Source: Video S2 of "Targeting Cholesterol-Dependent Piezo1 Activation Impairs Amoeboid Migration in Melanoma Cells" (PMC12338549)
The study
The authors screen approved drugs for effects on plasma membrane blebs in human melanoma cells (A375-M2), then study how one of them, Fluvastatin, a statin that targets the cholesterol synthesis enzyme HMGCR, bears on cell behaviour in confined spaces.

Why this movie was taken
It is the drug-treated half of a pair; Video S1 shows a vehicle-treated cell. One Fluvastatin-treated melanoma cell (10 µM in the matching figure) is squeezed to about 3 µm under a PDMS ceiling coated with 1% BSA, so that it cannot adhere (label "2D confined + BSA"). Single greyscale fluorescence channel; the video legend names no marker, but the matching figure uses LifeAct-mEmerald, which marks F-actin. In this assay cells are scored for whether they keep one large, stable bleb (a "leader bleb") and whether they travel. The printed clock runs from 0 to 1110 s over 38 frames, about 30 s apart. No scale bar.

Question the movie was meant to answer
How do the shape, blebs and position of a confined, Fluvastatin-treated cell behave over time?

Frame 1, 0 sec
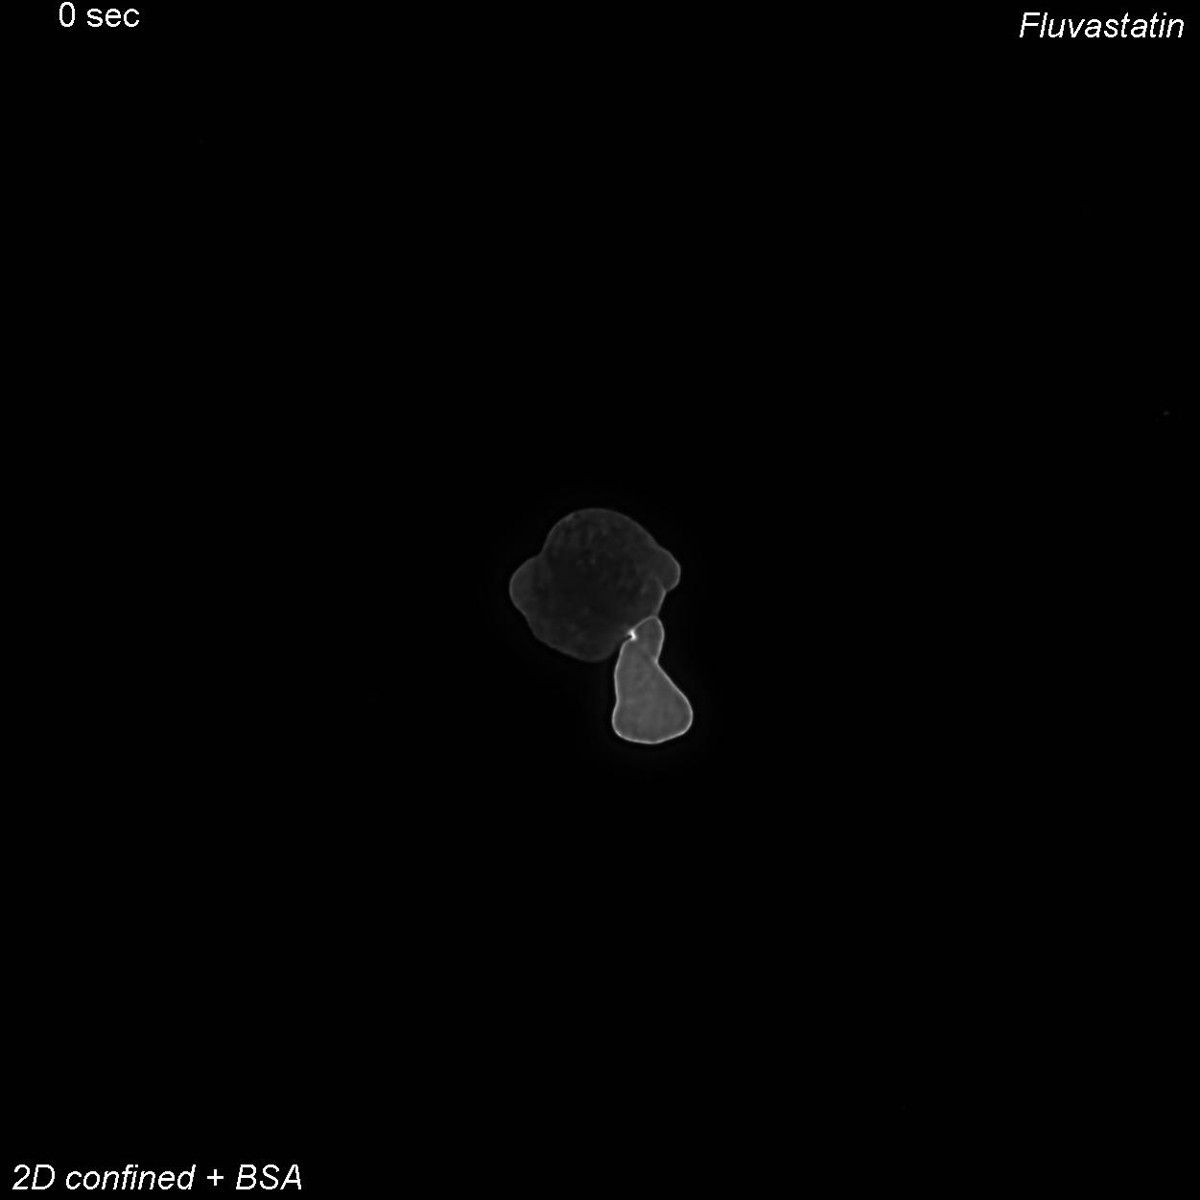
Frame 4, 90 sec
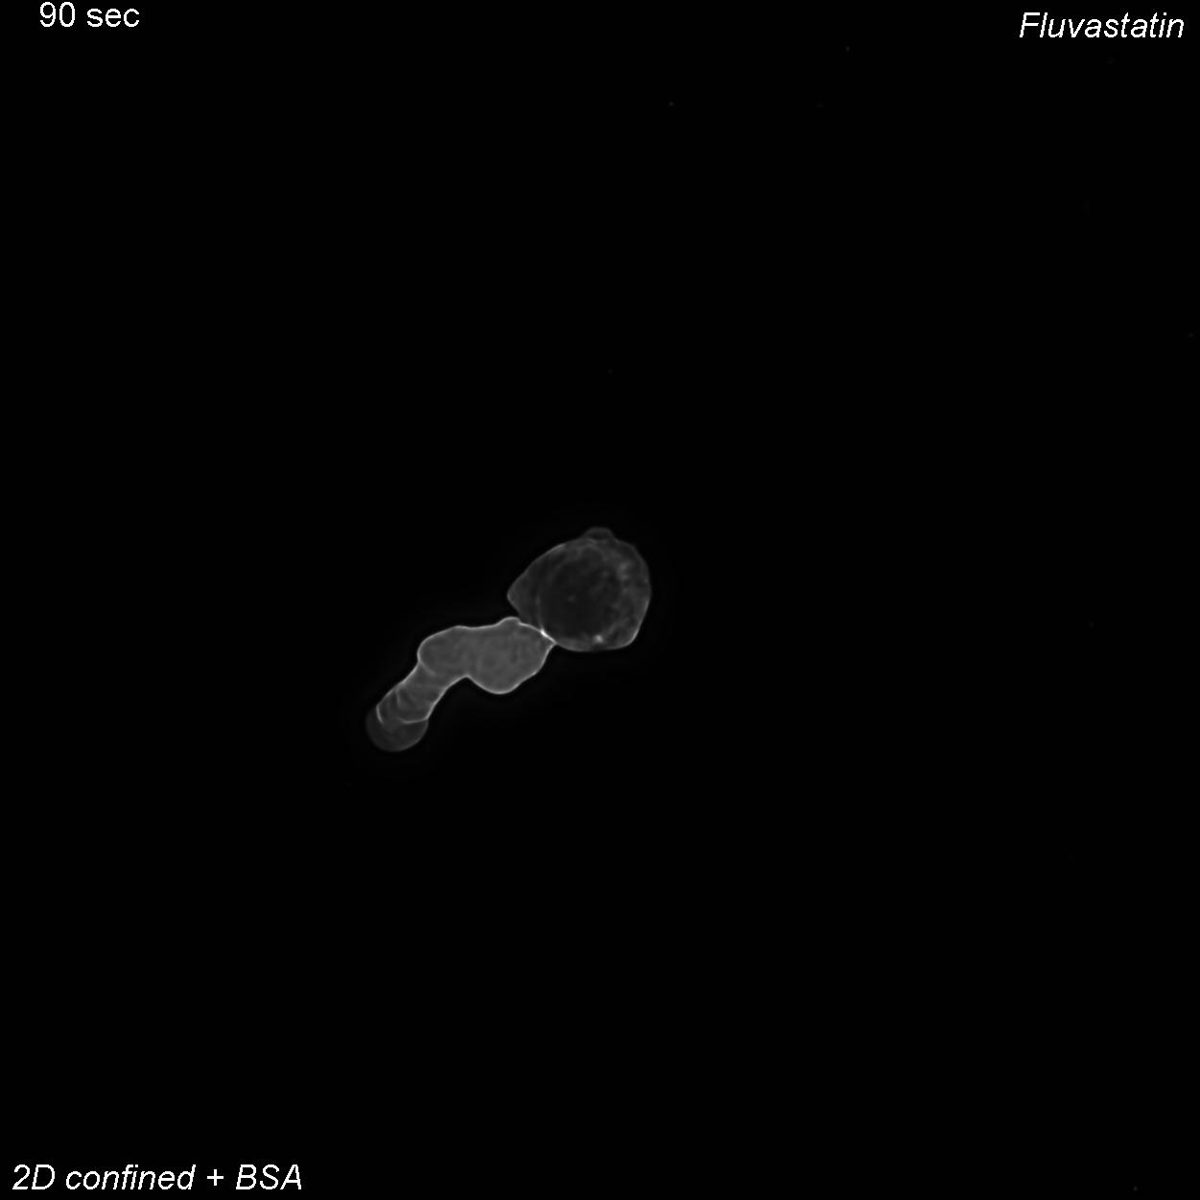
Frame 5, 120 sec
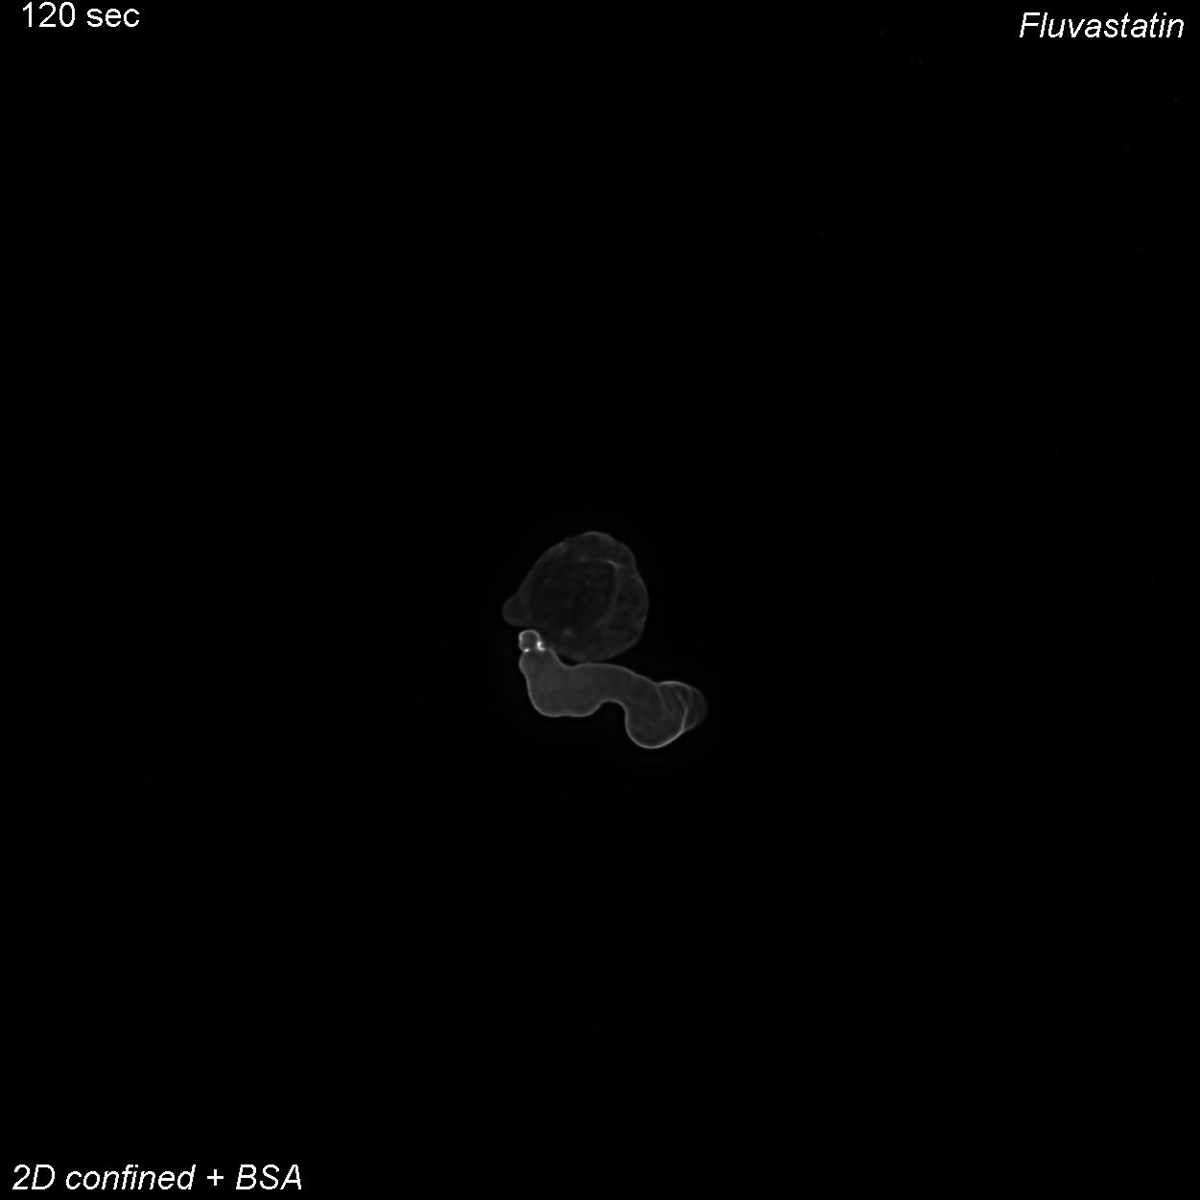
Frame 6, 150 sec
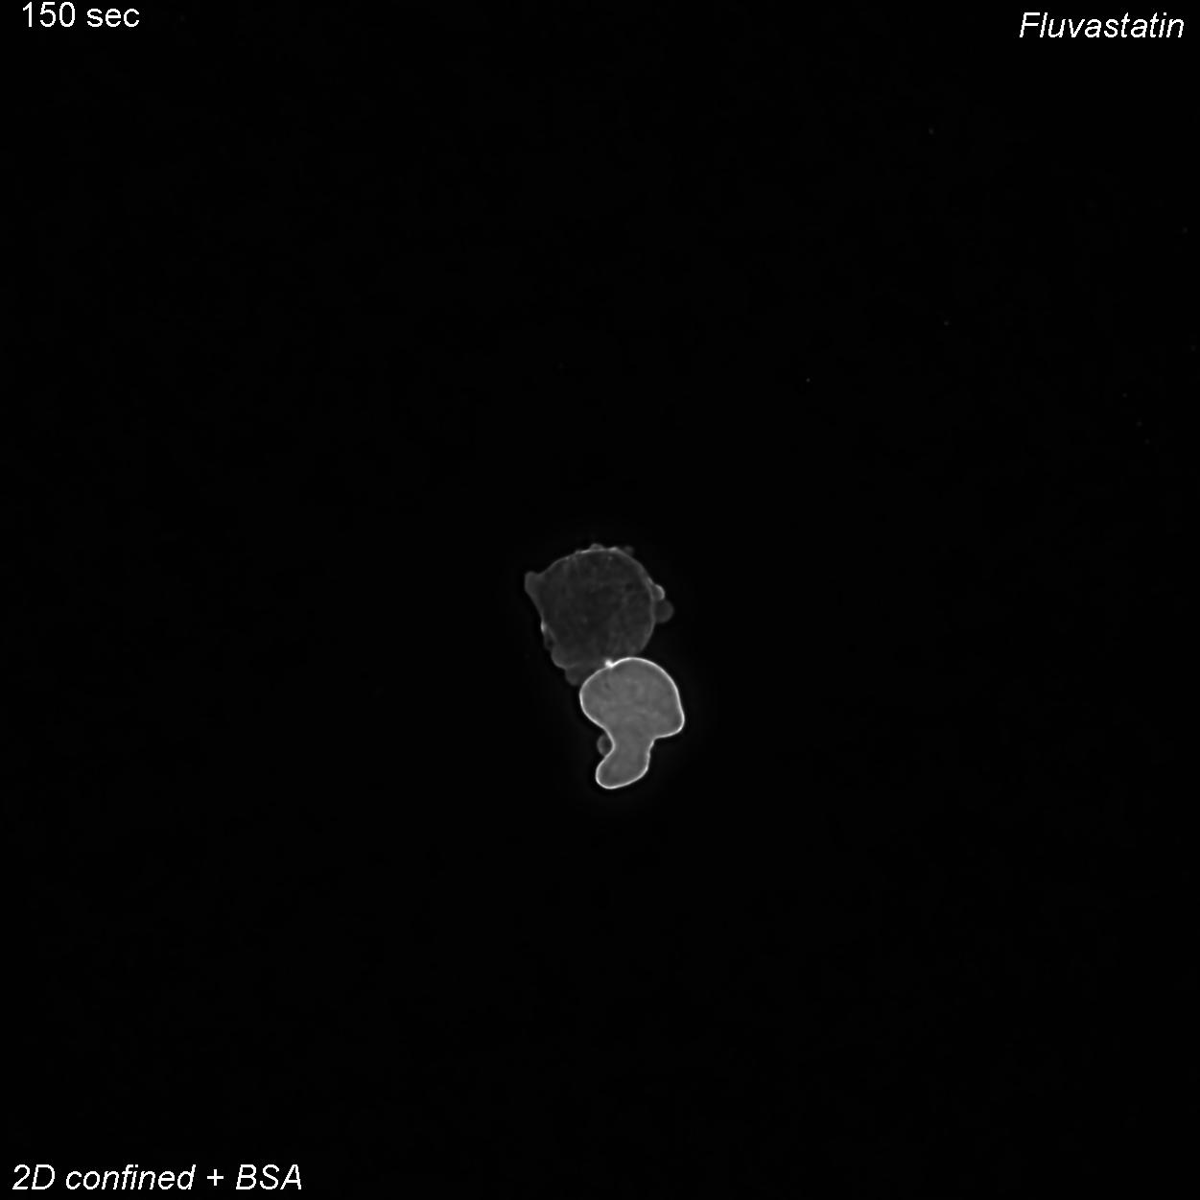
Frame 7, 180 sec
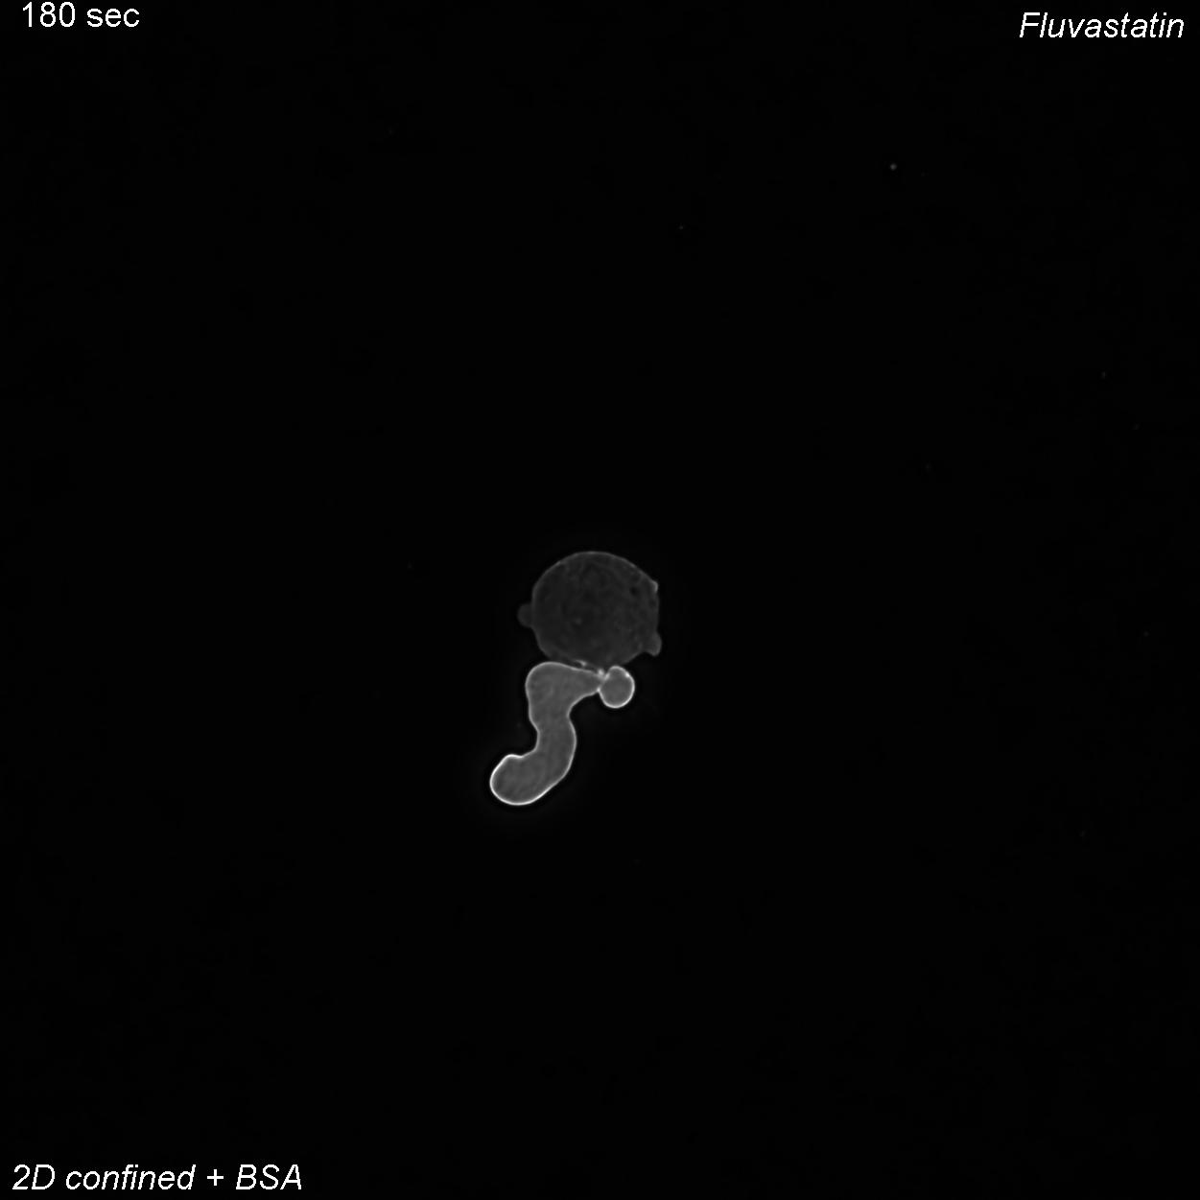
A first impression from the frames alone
Body drift follows the prevailing bleb direction, so propulsion may be intact but cancelled by redirection. The notes treat the body as almost stationary, but by eye its small displacements line up with the bleb direction averaged over several frames. From 0 to about 390 s the main outlets lie mostly on one side, and the body creeps that way by a large part of its eventual half-diameter drift. From 480 to 570 s the outlet and then the wide lobe point sideways, and the body shifts sideways. From 630 to 870 s blebs mostly leave the side opposite to the early ones, and the body drifts back. It shifts toward the next bleb side around 990-1050 s, then partly reverses after 1080 s. If real, the cell may still convert blebbing into weak traction, and the defect would be in direction persistence rather than force transmission. These would be different effects of a treatment. The agreement is loose from frame to frame, and body outline changes add error.

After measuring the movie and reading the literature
Stalled melanoma cell creeps toward its changing blebs
In the one statin-treated cancer cell filmed, the seemingly stuck cell body creeps towards whichever side its large blebs come out of, and because that side keeps changing most of the movement cancels; whether the drug also weakens the pull cannot be told from one treated and one untreated cell.

This is one statin-treated cell, and force was not measured, so no drug mechanism can be assigned.

Within that limit, the cell shown as a 'no leader' example does not jitter at random. I tracked its body by hand and by an independent automatic matcher and built a bleb vector from everything outside the body. Displacement points along the bleb vector in 33 of 37 intervals (automatic tracking alone, r=0.53), at three mask thresholds and with any epoch left out. Over 3-7 frames r is 0.74-0.85, beyond shifted, rotated and shuffled controls. A faint nearly fixed speck shows that stage drift is slow and does not follow the body's reversals.

The response accumulates with bleb direction and does not spring back or recoil. Pairs of frames with matched blebs show the whole cell displaced accordingly. Against this, those pairs number at most 17, simple whole-cell centroid windows showed nothing, the centroid regression was matched by 19% of shifts, and texture tracking was inconclusive. Slow internal rearrangement is therefore not fully excluded, nor local fluid flow. At 30 s sampling the lags are symmetric, so which comes first is open.

The first reader proposed intact propulsion cancelled by redirection. The cancellation is supported: constant gain in a fixed direction would give about 200 px, the actual bleb directions predict 57-61, and 49-55 were covered. Intact propulsion cannot be decided. The one vehicle cell also follows its bleb, at 41 px per frame, 6-8 times the statin cell's gain; no ten-interval window of the statin cell reaches this, even while its blebs stay on one side. But by the scale inferred from Fig 1D that vehicle cell runs at about 8 um/min, whereas the paper's leader-mobile median is near 0.5 and the statin cell's 8-min median is 0.43. The control is exceptional. Advance was larger when bleb direction was kept than switched, but significantly only by hand tracking.

The paper plots phenotype fractions throughout (Figs 1E, 3H, 5B, S1A) and speed and directionality for leader-mobile cells only; directionality was unchanged and speed fell. No figure tests displacement against bleb direction.

That confined A375 cells move toward a leader bleb is known (PMC4522647), and bleb lifetime is tied to persistence but not speed in A375M2 (PMC13364714). What is left as new is a single no-leader cell that still follows its transient blebs. Many no-leader tracks would settle how much is cancellation and how much is weak pull.

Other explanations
1. Internal rearrangement or outline bias, no true locomotion: the elastic term is about zero and matched-bleb pairs shift, but whole-cell centroid tests were null or weak, and compaction contributes in f1-4. 18%.
2. Propulsion wholly intact, only persistence lost (first reader): direction loss is seen; gain is far below the vehicle cell but comparable with the population median. Cannot be excluded; a version of the best explanation, about 25%. The paper's unchanged directionality and roughly halved speed in leader-mobile cells speak against it as the general drug effect, though no-leader cells were not scored there.
3. Stage drift: contradicted by the speck, 2%. Local fluid flow moving body and blebs together: not testable with one speck, which may be stuck to the glass; it would have to reverse with the blebs, 5%.
4. Recoil: wrong sign, rejected.
5. Body shift setting the bleb side: lags symmetric, open.

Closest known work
Nearest: PMC13364714 (opened, passages): A375M2 at 3 um; elongated-bleb lifetime correlates with persistence and diffusion but not speed; leader-bleb cells remaining under wortmannin/erlotinib lose persistence at unchanged speed. Same split of persistence and speed; differs in no statin and, in the passages read, no displacement-versus-bleb-vector analysis.
PMC4522647 (opened, passages): confined A375 cells migrate in the direction of the leader bleb. Same rule, stable blebs.
PMC4328143 (opened, passages): stable-bleb polarity raises persistence in zebrafish progenitors.
PMC8253594 (opened, passages): ADF/cofilin and leader-bleb speed.
PMC12338549 (opened): source.
Left as new: a no-leader, statin-treated cell still follows its short-lived blebs step by step (1 cell).

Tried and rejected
Inscribed-circle and opened-mask trackers swallowed fat blebs. Texture registration inconclusive. Whole-cell centroid windows null because blebs offset the centroid by a median 37 px. Centroid integral regression failed its shift null (19%). Same-versus-switched gain not significant by automatic tracking. My earlier view that no fixed reference exists in the statin movie was wrong: a speck is present. Recoil rejected by sign.

